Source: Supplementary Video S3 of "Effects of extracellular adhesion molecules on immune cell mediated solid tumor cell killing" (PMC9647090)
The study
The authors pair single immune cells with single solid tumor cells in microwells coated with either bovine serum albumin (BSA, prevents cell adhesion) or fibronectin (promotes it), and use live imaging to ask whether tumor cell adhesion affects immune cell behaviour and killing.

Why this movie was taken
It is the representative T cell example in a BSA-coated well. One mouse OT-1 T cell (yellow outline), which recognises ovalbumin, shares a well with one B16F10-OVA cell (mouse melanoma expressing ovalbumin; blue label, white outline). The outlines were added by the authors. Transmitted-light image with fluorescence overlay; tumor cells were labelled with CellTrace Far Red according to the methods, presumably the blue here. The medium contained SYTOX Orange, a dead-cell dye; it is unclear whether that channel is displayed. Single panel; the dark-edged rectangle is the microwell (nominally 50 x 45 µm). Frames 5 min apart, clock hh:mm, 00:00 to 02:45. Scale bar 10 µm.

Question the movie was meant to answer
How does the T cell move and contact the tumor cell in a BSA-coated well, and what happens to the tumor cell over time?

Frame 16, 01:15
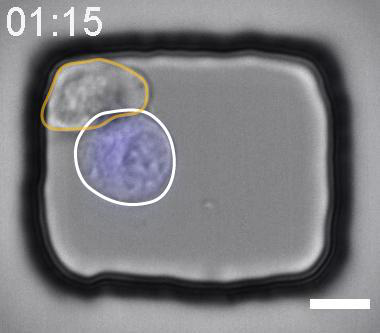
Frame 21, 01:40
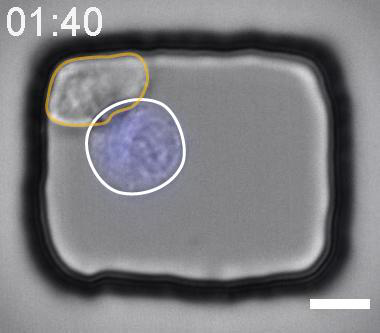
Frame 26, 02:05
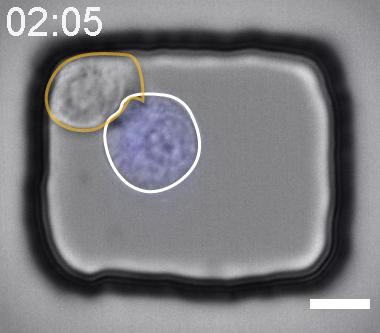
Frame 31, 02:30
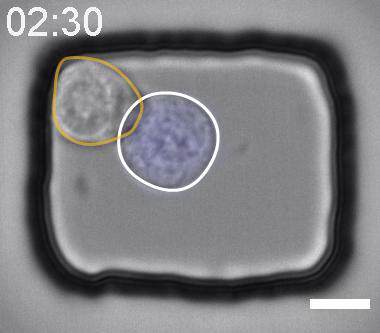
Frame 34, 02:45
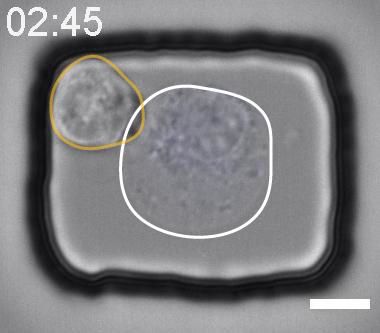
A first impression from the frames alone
Ballooning is lopsided: the contact side stays in place while the free side expands, and the granular contents separate from a clear region. Between 02:40 and 02:45 the target's edge at the T cell hardly moves, while its free sides move outward by several µm. At 02:40 a pale, organelle-poor margin is already visible away from the T cell, and at 02:45 the tracer-bearing granular material sits in the upper part of the balloon with a clear region beyond it. Inference: the synaptic side may be held by adhesion or a stiffer cortex, so that the membrane lifts off the cytoskeleton at the far side, away from the presumed site of attack. The simpler alternative is that the T cell, backed by the corner, just blocks expansion on that side.

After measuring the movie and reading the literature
Dying melanoma cell balloons away from its killer
In one filmed pair, a loose melanoma cell under attack ballooned away from the T cell wedged in the well corner, as a free ball swelling against an obstacle would, while its grainy contents lagged to a side that does not line up with the contact.

A T cell that makes its target leaky can end it by lytic swelling. Does the contact give that swelling a direction? There is one balloon here (1 of 4 movies), and none of the tests that would isolate a cause can be run: no second pair, no open-space T cell, no inert obstacle, no membrane or actin label.

What is seen. The melanoma cell is steady to frame 32 (equivalent radius 8.5 µm), swells to 9.1 µm at 02:40 and to 13.2 µm at 02:45. In the last step the contact side moves -1.2 µm and the far side +8.6 µm; in a quiet step both change by under 0.3 µm. A pale lower margin is present at 02:40, and at 02:45 granules and tracer sit 2-3 µm toward the top of the balloon; the pale zone is organelle-poor, not empty. Edges are the authors' drawn outlines.

The interpretation is not supported. A circle growing by the measured 4 µm and shifted away from the T cell just enough to stay in contact reproduces 93% of the main step. Shifts in other directions do worse except within about 15° of it, and a downward, wall-driven shift explains nothing. Thus no stiff synaptic cortex is required. This fit cannot tell blocking from adhesion or from coincident drift, since the loose cell had been moving before.

What went against me. The same model does poorly in the first step (R2 0.36 against 0.50 for a downward shift): the first bulge points about 40° off the contact axis. In the main step the cell moves 1.2 times as far as needed. My estimate that the balloon lay 0.5 µm from the top edge depended on where a graded rim is taken to end, so wall contact is not shown. The content position, about 60° off the contact axis, is unexplained; it also argues against lift-off opposite the synapse.

The other three movies contain no ballooning target, so nothing is claimed about T-cell killing in general. The source paper prints the balloon in Figure 6A but its text and Methods discuss only contact and killing time; its figures on cell rounding in BSA do not include B16.

The nearest opened work shows ballooning in gasdermin E-driven secondary necrosis (PMC5216131), and a review links granzymes to such death. What remains new is a direction in one constrained cell, which is weak ground. The decisive test is many pairs with T cells in open space, membrane and actin labels, fast frames, soluble-perforin controls and an inert bead as obstacle.

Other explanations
1. Adhesive synapse tethers the patch: about 0.3 as a contributor (not exclusive). For: outlines still overlap at frame 34. Against: pressing contact gives the same; the nearest edge receded about 1.6 µm from the T-cell centroid.
2. Stiffer cortex at the contact, lift-off at the far side: about 0.08. For: target-side actin and local stiffening are reviewed for synapses (PMC6563383). Against: first bulge about 40° off axis, granule-poor zone bottom/lower left; no label.
3. Content position set by something other than contact (chance lift-off site, nucleus, focal slice, wall): about 0.6 for the content asymmetry. For: offset 271-289°. Against: one event. I had put the balloon 0.5 µm from the top edge; that assumed an edge line. The rim is graded and its brightest line is about 3.8 µm away, so wall contact is not shown.
4. Free drift that happened to point away from the T cell: about 0.15. For: the cell moved earlier, and over-shifts the model. Against: direction agrees within 8° in the main step.
5. Outline or display artefact: about 0.05. Against: label-free granularity and tracer agree on the offset; no stage drift.

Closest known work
Nearest: PMC5216131 (opened in passages): GSDME/DFNA5 turns apoptosis into secondary necrosis with membrane ballooning. Same terminal form; no killer cell, no direction. Left as new: only the direction and content position in one T-cell-killed target. 
PMC7794676 (review, passages): granzyme B/GSDME and granzyme A/GSDMB give lytic death under CTL/NK attack; no geometry. 
PMC6294780 (passages): balloon-like protrusions in necroptosis, volume rise up to 50% before pyroptotic rupture in macrophages; no synapse. 
PMC8293990 (passages): osmotic pressure and cytoskeleton in pyroptotic swelling; no contact asymmetry. 
PMC6563383 (review, passages): target-side actin and stiffness at the synapse; no ballooning direction in passages read. 
PMC12779560 (abstract passage): ballooning when necroptotic rupture fails. 
PMC5814191, PMC4820656 (word search only): no description of ballooning found. No paper found that measures balloon direction against killer contact.

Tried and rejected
First segmentation failed where outlines cross (its target areas and tracer values unused). First texture map contaminated by drawn lines, redone with masks. Stray-pixel radii at 135°, 330°, 345° in a check cleaned in a check. Fixed-centre swelling rejected for 33 to 34. Top-wall-only shift rejected for 33 to 34 (R2 -0.02) but better than the contact model for 32 to 33 (0.50 against 0.36). My earlier '0.5 µm from the wall' withdrawn. Ten literature searches gave no study of balloon direction.

